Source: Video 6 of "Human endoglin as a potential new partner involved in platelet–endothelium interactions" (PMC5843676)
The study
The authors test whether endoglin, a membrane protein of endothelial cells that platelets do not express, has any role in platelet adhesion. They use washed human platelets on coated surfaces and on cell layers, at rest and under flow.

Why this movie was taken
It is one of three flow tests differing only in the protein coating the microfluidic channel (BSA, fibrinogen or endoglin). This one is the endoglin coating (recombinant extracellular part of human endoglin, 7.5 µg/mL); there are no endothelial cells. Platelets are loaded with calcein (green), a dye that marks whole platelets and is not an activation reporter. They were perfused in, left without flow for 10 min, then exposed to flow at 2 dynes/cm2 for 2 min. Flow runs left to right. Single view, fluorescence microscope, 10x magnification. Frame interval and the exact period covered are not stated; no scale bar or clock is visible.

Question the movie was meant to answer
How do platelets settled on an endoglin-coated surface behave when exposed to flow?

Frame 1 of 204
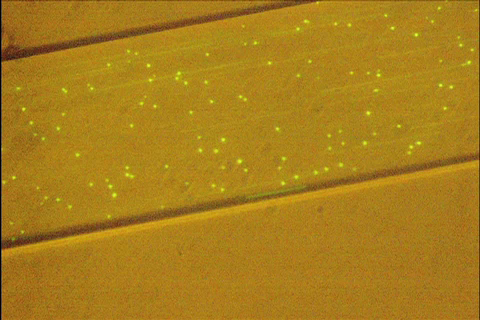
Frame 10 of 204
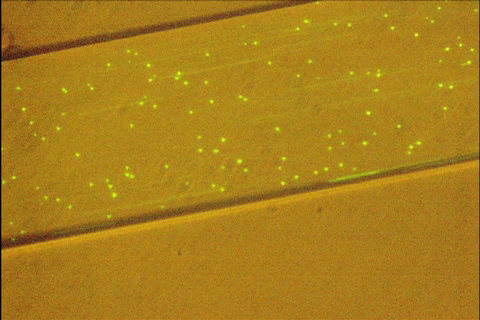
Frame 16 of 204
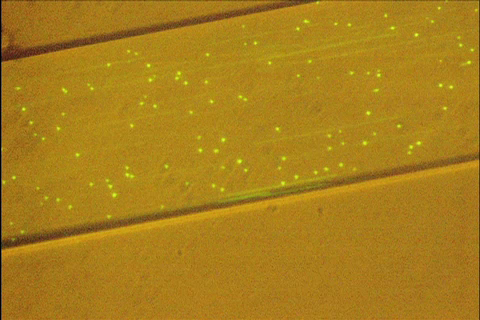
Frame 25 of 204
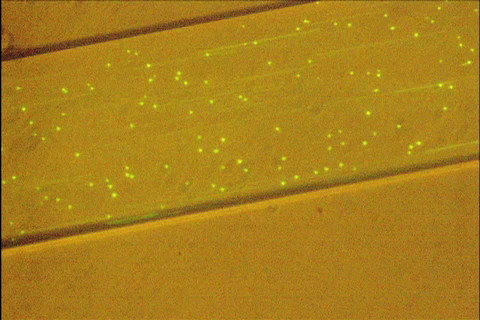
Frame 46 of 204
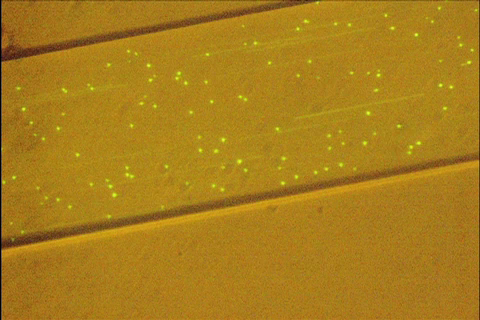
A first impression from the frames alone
Streak length is a built-in speed gauge, and it suggests the clip covers seconds to tens of seconds, not the full two minutes. In the frames, travellers advance about one streak length per separate image, so the exposure nearly fills the interval, and many streaks span roughly a tenth to a third of the field width. Established physics: 2 dynes/cm2 in a watery buffer means a shear rate of a few hundred per second, so a platelet even a few micrometres above the floor should move near a millimetre per second. Inference: if a 10x field is about a millimetre wide (assumed), the roughly 60 separate images cannot span two minutes at the stated shear. Either the hold shown is brief, or the actual shear is much lower than stated. Both change how strong the adhesion claim is.

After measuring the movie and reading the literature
Platelet streaks suggest clip shows only seconds
The light trails of drifting platelets act as a rough speed gauge and suggest that, if the stated flow is right, this one clip shows somewhere between about 2 and 39 seconds of the two-minute flow test, although no time stamp exists to prove it.

What cannot be tested comes first: the movie has no time stamp, frame rate, pixel size or channel height, so its duration and its flow cannot be measured separately. What follows is conditional.

Platelets not stuck to the endoglin coating appear as streaks because they move while the shutter is open. The first reader proposed that the streaks measure speed, and that the speed does not fit a clip covering the full two minutes at the stated shear.

The observation holds. The file contains about 60 separate images. A streak followed to the next image advances 1.08 of its own length, in 58 links against 5 expected by chance. The exposure therefore fills about nine tenths of the interval. The same ratio is found in four of four other flow movies measured.

Does the file keep camera time? After a long hold the advance doubled in 4 of 4 cases in the BSA movie, 11 of 11 links. In the endoglin movie only one link could test this; it doubled. In the fibrinogen movie, holds of five frames were split evenly between single and double advances, and 6 of 52 ordinary images jumped without a hold. Playback is thus roughly, not strictly, faithful.

The interpretation is partly supported. At 2 dynes/cm2, the fastest and slowest travellers bracket the clip at 6-39 s for the usual BioFlux dimensions, and 1.7-39 s over wider widths, heights and viscosities; none reaches 120 s. At an assumed 30 frames per second it would last 6.8 s, with the fastest platelets near the speed limit for the stated shear. The paper says recording was in real time. A short excerpt is the simplest reading. A two-minute clip would need 0.03-0.65 dyn/cm2 and exposures near two seconds; this is unlikely, not excluded.

This does not weaken the published count, which the supplement says was taken at the end of the experiment. It means only that this clip by itself probably shows seconds of holding, during which 0 of 101 bright in-channel spots was lost; a control with erased spots found 9 of 10.

Two side results are seen but unexplained. Travellers move 65 px per image on endoglin, 40 on BSA and 29 on fibrinogen, one movie each, with height and focus uncontrolled. And streaks advance right to left in all five flow movies measured, while the legend says left to right.

Reading speed from streaks is established; streak velocimetry is described as conventional in PMC8433405. This is a technical caution about one unlabelled clip, with no new biology. Original metadata would settle it.

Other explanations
(1) Clip spans 2 min at a much lower shear: wall stress would be 0.03-0.65 dyn/cm2 over all geometries tried, with exposures near 2 s. Not excluded by pixels; about 10%.
(2) Clip spans 2 min at 2 dyn/cm2: the median traveller would sit about 0.3 um up, below a platelet radius; under 3%.
(3) Brief clip, shear moderately off: not excluded, about 25%; the duration range is too wide to test it. Linked travellers move 65 (endoglin, n=56), 40 (BSA, n=278), 29 (fibrinogen, n=416) px per interval and 31 px in HUVEC+CXCL12, one movie per condition. Height, focus, aggregates, exposure or flow could cause this.
(4) Blended or repeated frames fake the advance: rejected by shuffle and mirror controls.

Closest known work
Nearest: PMC8433405 (opened, passages): calls particle streak velocimetry the conventional method in microchannels; same family of method, applied there to inertial migration, not to platelets. PMC5843676 (source, opened): same assay, no speeds. PMC11280353 (opened): BioFlux modelled as 400 x 70 um, 1-5 dyn/cm2; supplies geometry. PMC1618384 (opened): real-time platelet adhesion to fibrinogen at 13-1500 /s, shear from flow rate, no streaks. PMC7910588 (opened): BioFlux monocyte assay; no dimensions in passages read. PMC9630545 (not opened, abstract only): micro-PIV shear around a cell. Left as new: only the application to this unlabelled clip.

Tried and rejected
Rejected: repeated frames as the cause of advance (5 shuffled links vs 58). Narrowed: my first range of 6-39 s, now 1.7-39 s over wider geometry; and the claim that dropped images double the advance in this movie, which rests on one link. Not usable: photobleaching as a clock (brightness 1.008 to 0.995, no known rate). Rejected: 0.2 mL/min as a BioFlux check; by the parallel-plate formula it far exceeds 1 dyn/cm2 in a 350 x 70 um channel, so it probably refers to the other chamber (inference). Not achieved: fitting a velocity profile, because heights are unknown.

